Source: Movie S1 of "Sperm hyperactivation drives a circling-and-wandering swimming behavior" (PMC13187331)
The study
The authors film bull sperm in microfluidic devices, in a standard Newtonian buffer (TALP) or in TALP thickened with polyacrylamide to mimic mucus, with or without caffeine to induce hyperactivation. They measure how the cells swim and interact with surfaces.

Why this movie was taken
It is part of the baseline description of motility before stimulation. Thawed, cryopreserved bull sperm are in TALP, with no caffeine or polyacrylamide named in the label; the label calls this condition progressive motility. Single-panel phase contrast, with no fluorescent marker. Bull sperm have a paddle-shaped head and a flagellum; in this imaging, head brightness depends on the head's orientation, and its thin edge appears bright. The semen had been stored in egg yolk extender; the small particles in the field are not identified for this movie. Experiments were kept at 38 °C. Recorded at 100 frames per second: 300 frames, 0.01 s apart, printed clock 0.00 to 2.99 s. Scale bar 100 µm.

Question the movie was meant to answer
How do unstimulated sperm move in this buffer, and what, if anything, happens to the orientation of the head over time?

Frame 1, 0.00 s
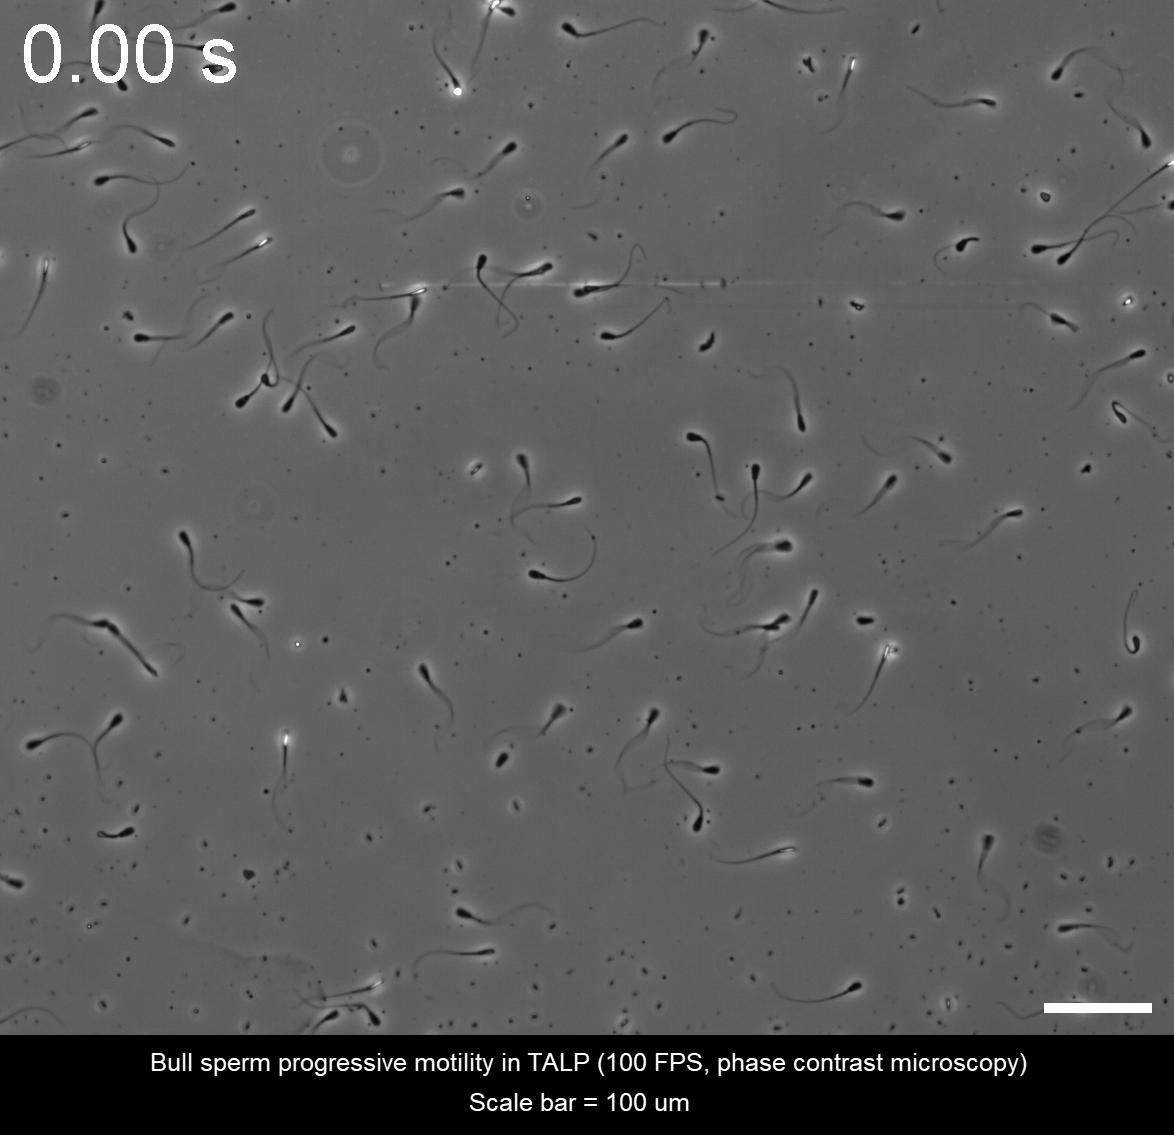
Each bull sperm is a self-propelled cell: a flat, paddle-shaped head carries the DNA, and a flagellum drives it. From other work, axonemal dyneins slide microtubule doublets against one another, using ATP from midpiece mitochondria and from glycolysis further along the tail, and regulated sliding becomes a bending wave travelling toward the tip. At this scale viscosity overwhelms inertia, so thrust lasts only while the wave runs. If the beat has an out-of-plane component, its torque can roll the whole cell about its long axis. The flat head reports that roll, since it looks dark and broad face-on and bright and narrow edge-on. The experiment asks how unstimulated cells swim in thin buffer, and whether their heads keep turning or settle.

At this instant most flagella hold one or two shallow bends, as expected of low-amplitude, non-hyperactivated beating, and the cells point in many directions. Most heads lie dark, roughly face-on, while a scattered few are bright and slender, so the cells occupy different roll angles. That mix fits rolling cells caught at different phases, but also cells fixed in different orientations. A few tails are sharply hooked or folded, probably freeze-thaw or osmotic damage. One frame cannot show which cells are motile.

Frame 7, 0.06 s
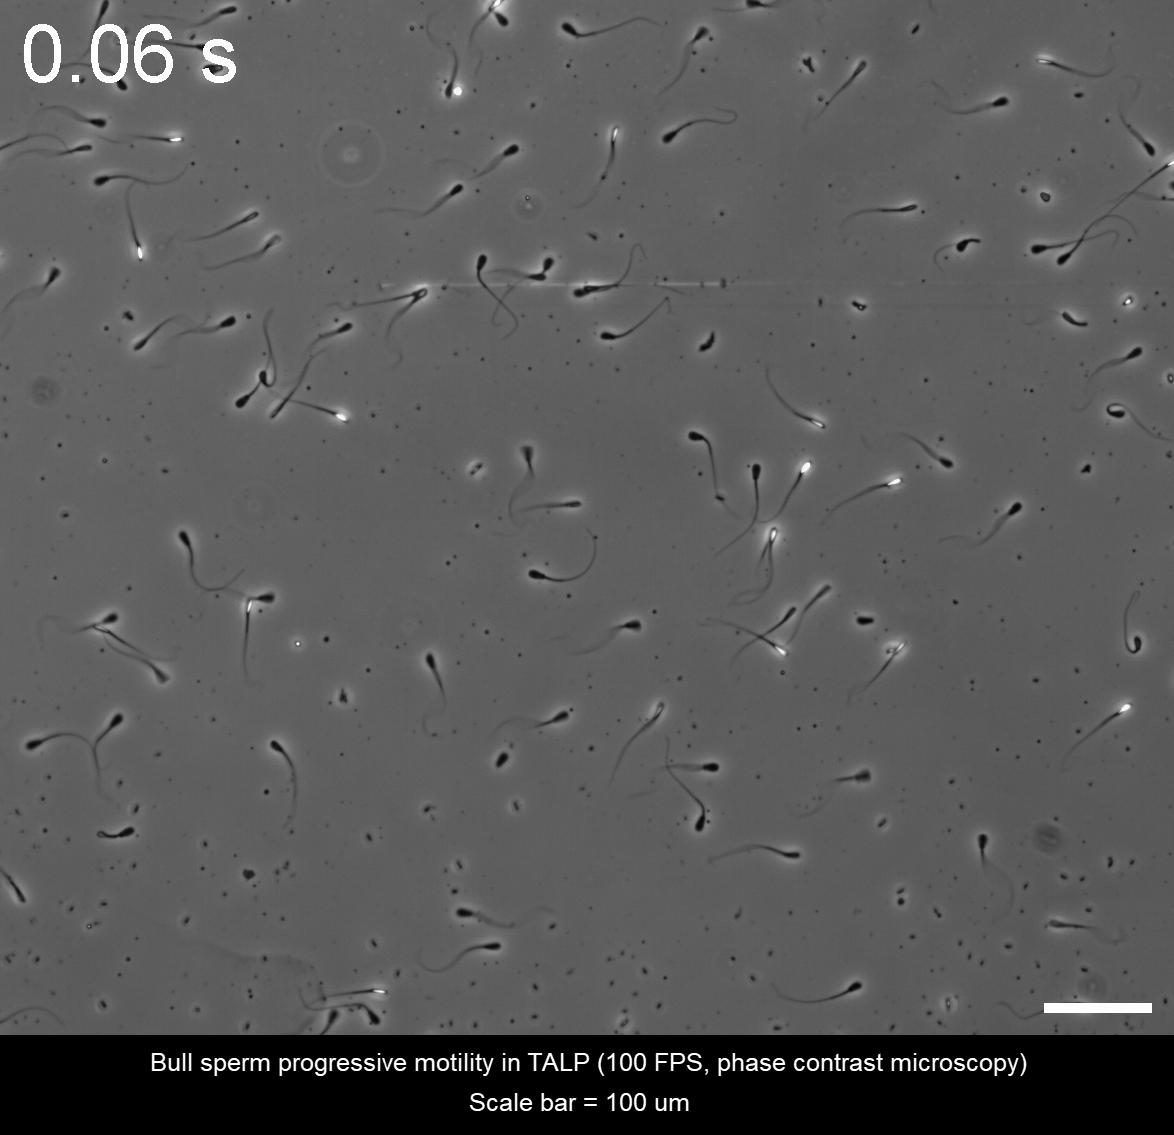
The motile sperm are driving bending waves down their flagella and changing the roll angle of their heads within tens of milliseconds. In beating cells the tail reshapes from one 10 ms step to the next while the head swings side to side, as expected when a transverse flagellar force is balanced by viscous drag on a free head. One swimmer swings round by roughly a right angle, but most advance only a few to about 15 µm.

The same heads go from dark to bright and slender and back to dark, often staying edge-on for just 10-20 ms, so much of the earlier mix reflects cells caught at different phases. An out-of-plane beat probably supplies the torque. Brightness alone cannot separate full rotation from rocking, because either brings the edge into view.

Other cells, including one with a rigid C-shaped tail and several with hooked tails, hold both shape and dark heads throughout. Their steadiness links the flashing to active beating.

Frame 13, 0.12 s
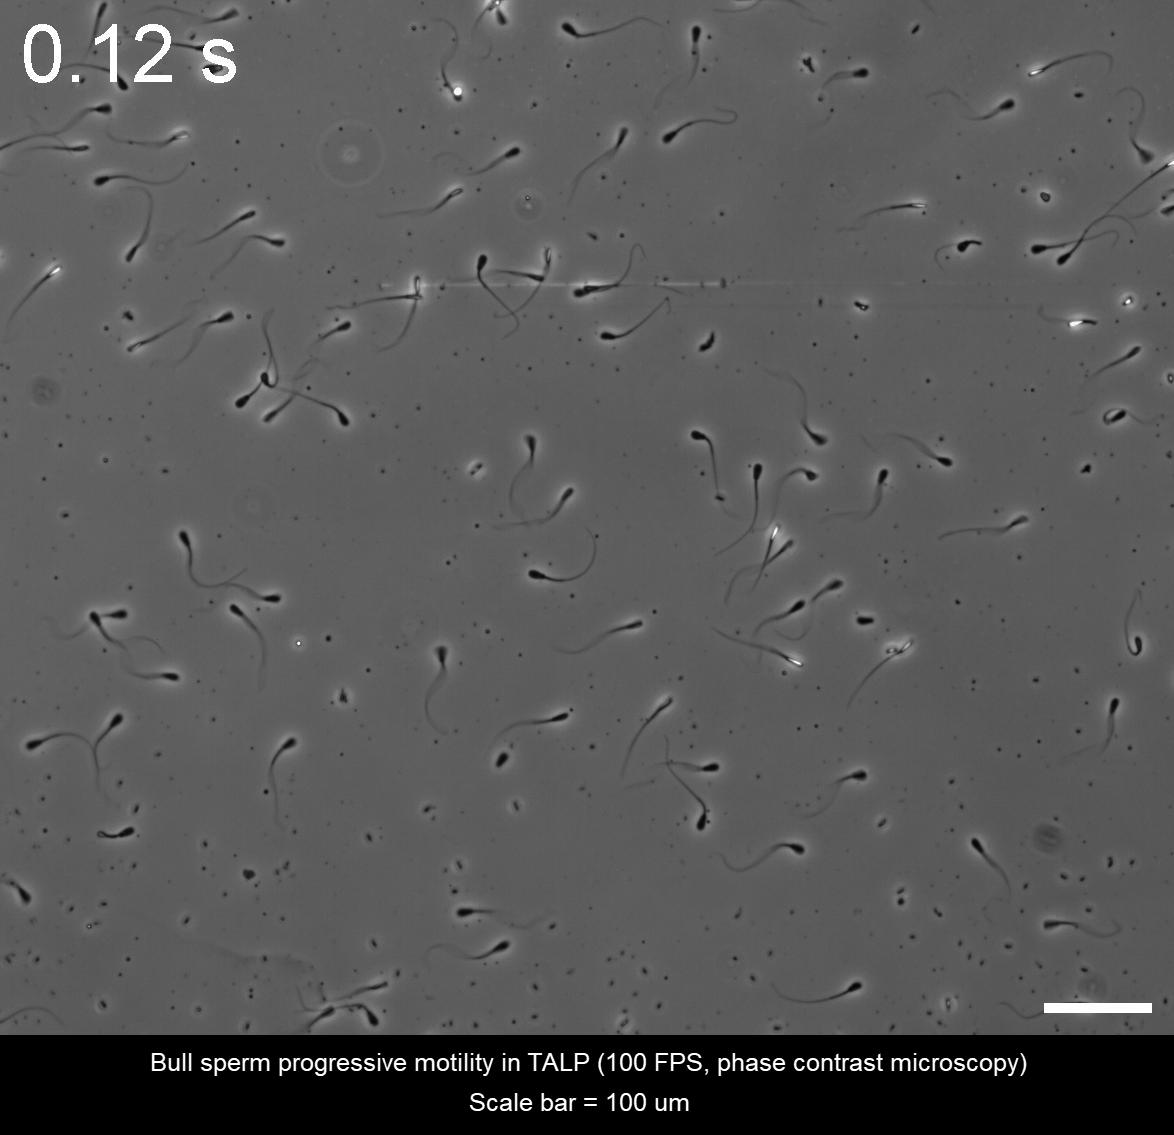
The motile sperm repeat the head reorientation in step with continued beating, so the flashes are a cycle rather than a single turn. Several swimmers that were edge-on at the start went dark and broad, then edge-on again 40-60 ms later. A full roll shows an edge twice, so this spacing would mean roughly 8-12 turns per second. Rocking could give the same rhythm, and no cell yet reveals which face it shows.

The roll probably involves the whole cell: in many sperm the flagellum looks straighter when the head is edge-on and curved when it is face-on, as if the main bending plane tilts out of view along with the head. A straight phase of the wave could contribute. Most swimmers gain only about 5-15 µm net while their heads swing back and forth.

The C-shaped cell and several bent-tailed cells keep their dark heads and positions, further tying reorientation to active beating. No swimmer has clearly settled into one orientation.

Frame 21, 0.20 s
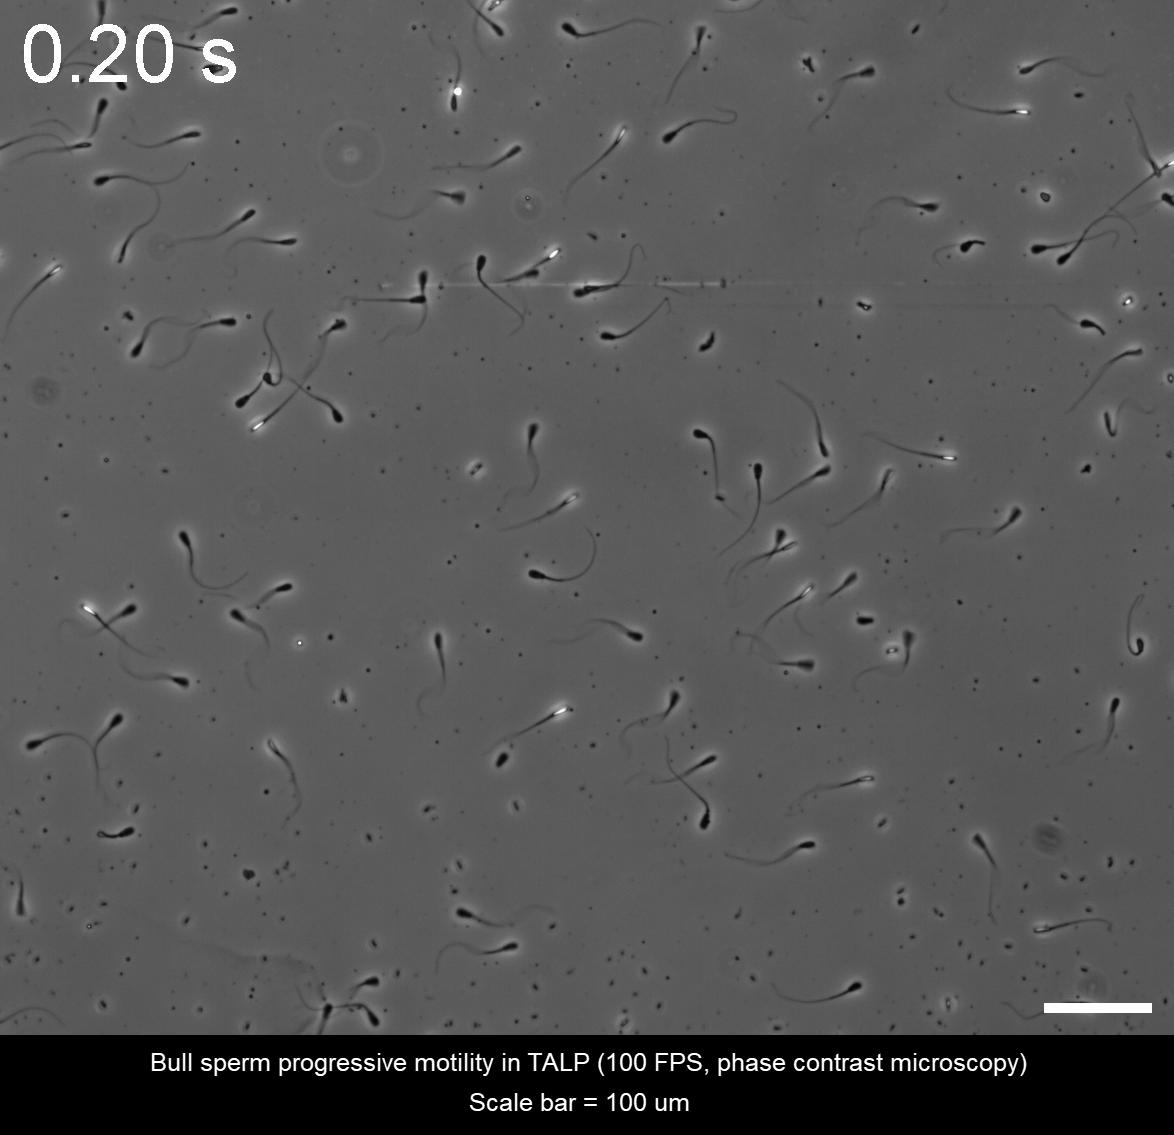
The swimming sperm keep cycling their heads through the edge-on orientation, and each cell does so on its own schedule. One cell in the lower right group shows its edge at 0.13 and 0.19 s, a neighbour at 0.16 and 0.20 s, and another at 0.12 and 0.17 s. These 40-60 ms intervals match the earlier estimate, and the lack of a shared phase suggests that each flagellum drives its own head rather than a common flow turning them all. If the cells beat near 20 Hz, as reported for bull sperm, one edge view per beat could mean half a roll per beat or one rocking cycle. These frames do not separate the two.

The link between an edge-on head and a straight tail holds only loosely: several edge-on cells look nearly straight, but others keep a curved flagellum. That fits a beat that is not confined to one plane.

Several swimmers gain about 10-15 µm in 80 ms, so the rocking or rolling accompanies forward swimming. The C-shaped cell stays dark and in place, and no swimmer has clearly stopped reorienting.

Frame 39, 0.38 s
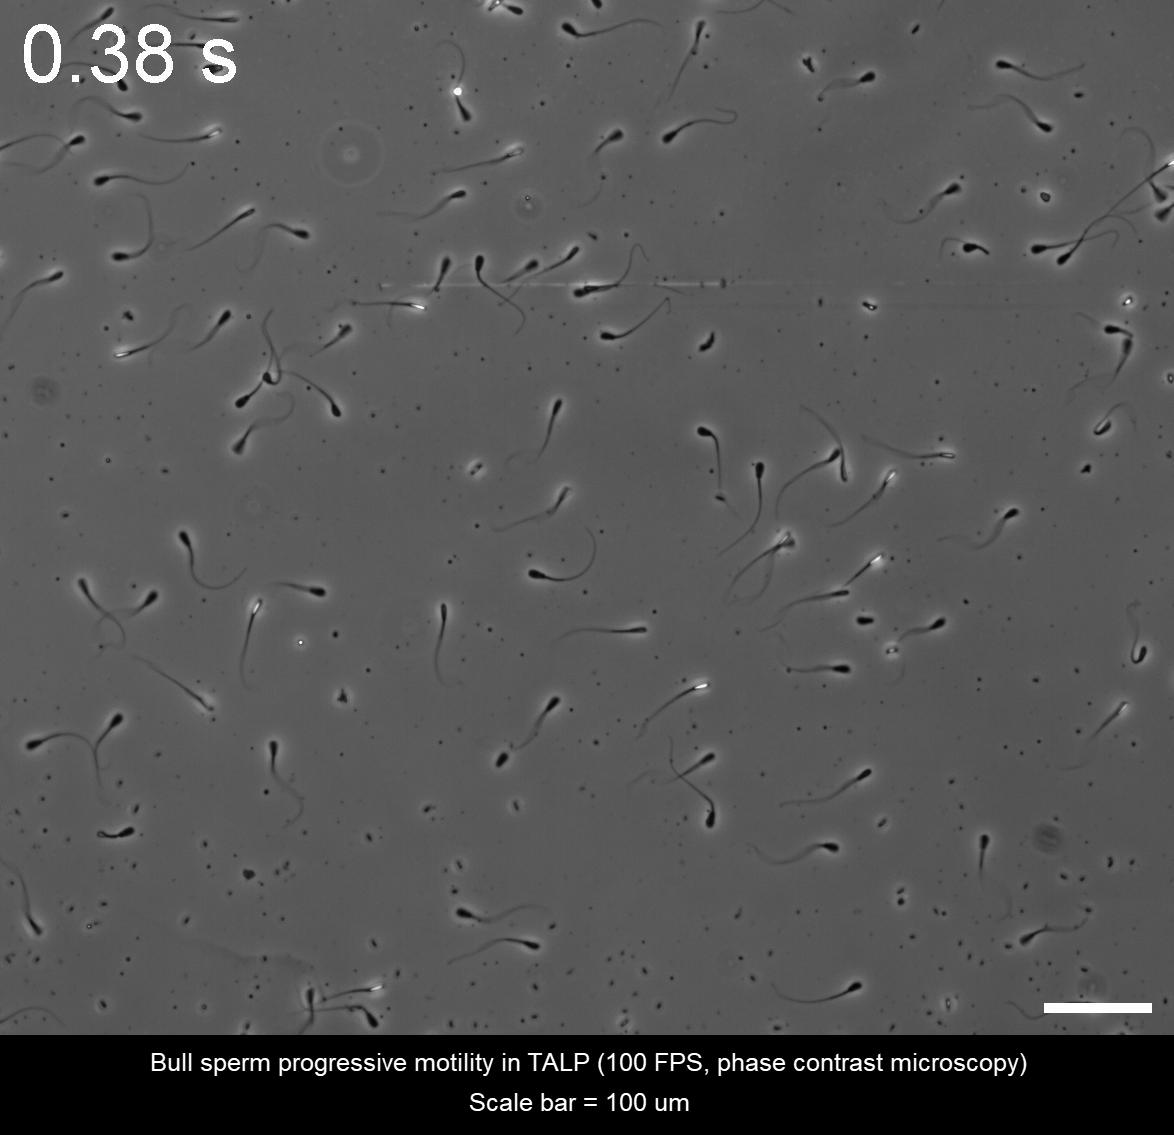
The beating sperm now separate into cells that convert their waves into travel and cells that do not, yet nearly all keep reorienting their heads. Over 0.18 s several swimmers advance about 25-35 µm along the way their heads point, roughly 140-190 µm/s, though head swing inflates speeds taken over so short a time. One of them, right of centre, shows its edge at 0.23, 0.29 and 0.35 s and its face between, all while advancing.

By contrast, a few cells swing and flash but barely move. The tail of one ends at a particle and may be tethered there; others may be stuck to the surface or beating inefficiently. So head reorientation needs a working flagellum but not forward travel, consistent with torque from the beat itself.

One swimmer at the left breaks the pattern. Since about 0.09 s it has shown only its broad dark face, although its tail beats, its head swings and it advances about 24 µm in this interval (roughly 130 µm/s). Its neighbours flash every 40-70 ms, so a dark spell of nearly 0.3 s suggests a cell that is not rolling, perhaps because its beat stays nearly in one plane. The C-shaped cell and several bent-tailed cells stay dark, and rolling versus rocking remains open for the rest.

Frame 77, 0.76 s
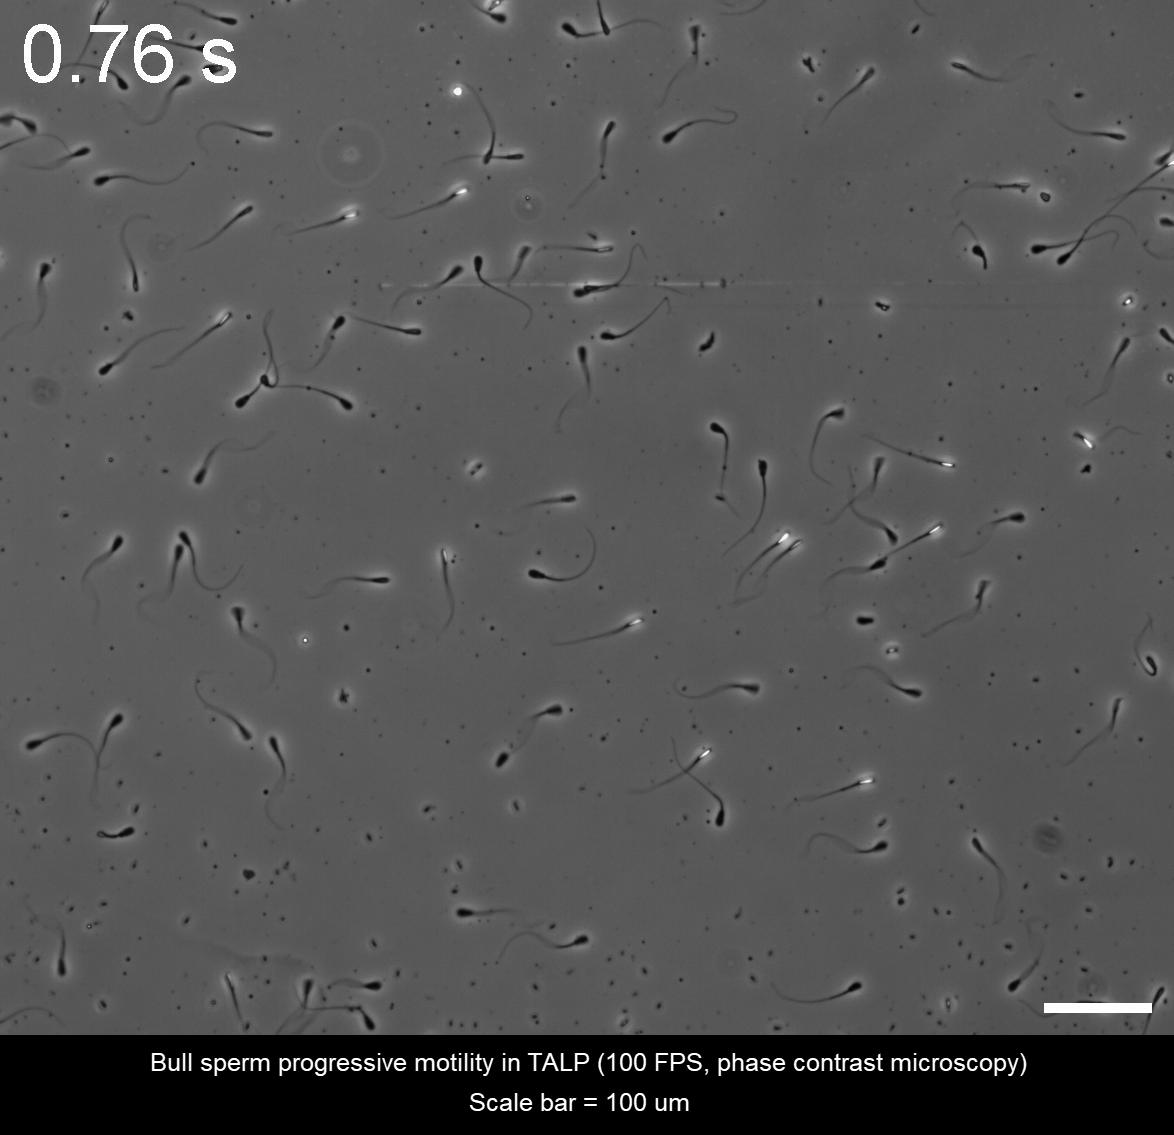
The progressive sperm hold their pace, and all but one keep reorienting as they go. Right of centre, one swimmer covers about 53 µm along a gently bending path (roughly 135-140 µm/s) and shows its edge at about 0.38, 0.44, 0.51, 0.58, 0.65 and 0.71 s. Its head therefore turns every 60-70 ms without a pause. Rolling may help keep such paths straight by turning any beat asymmetry through all directions, as reported for bull sperm (PMC8387022), but that remains a guess here while rocking is possible.

The exception is the face-on swimmer at left. It advances about 50 µm with a beating tail and swinging head, yet shows no edge at any moment, and its path bends steadily to its left. An unrolled, slightly asymmetric beat would do this: in other work, non-rolling bull sperm swim in circles (PMC6023239).

Other cells beat and flash without getting anywhere, including the close pair near the centre and several single cells. Suspended particles drift past them at about 10-35 µm/s, yet these cells stay put, so most are probably held at the surface rather than merely propelling poorly. The C-shaped cell remains dark and in place.

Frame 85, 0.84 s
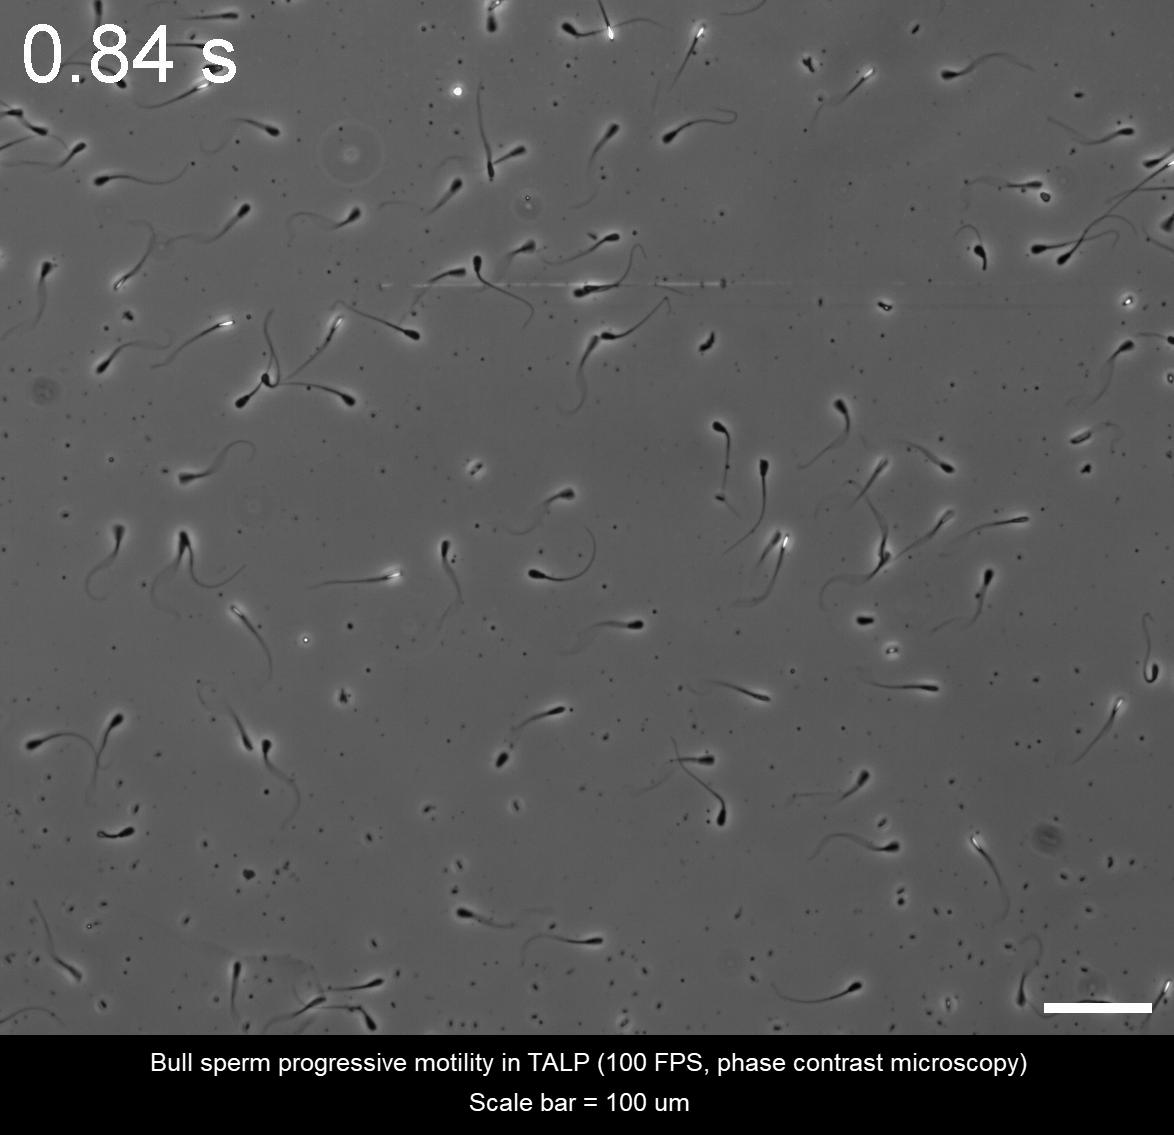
The sperm keep coupling each side-to-side head swing to a change of roll angle. A cell left of centre, next to a static cluster of joined sperm, holds its head dark and steep, shows its edge at 0.79 s as it sweeps sideways, lies dark and shallow at 0.80-0.81 s, then shows its edge again on the way back at 0.83-0.84 s. A neighbour of the C-shaped cell shows its edge at 0.77 and 0.81 s, dark in between. Swing and roll probably share one source, a flagellar wave that bends partly out of plane.

The rhythm varies more than I suggested: several cells leave 60-80 ms between edges, so the 40-60 ms range was too narrow. Differences in beat frequency probably contribute.

Both of those cells flash while gaining almost no ground, whereas a few swimmers advance about 10-15 µm. The face-on swimmer at left reaches an inert sperm with a fixed S-shaped tail and still shows no edge, so swing and roll can come apart. The C-shaped cell and the joined cluster stay dark. Rolling versus rocking remains unresolved for the flashing cells.

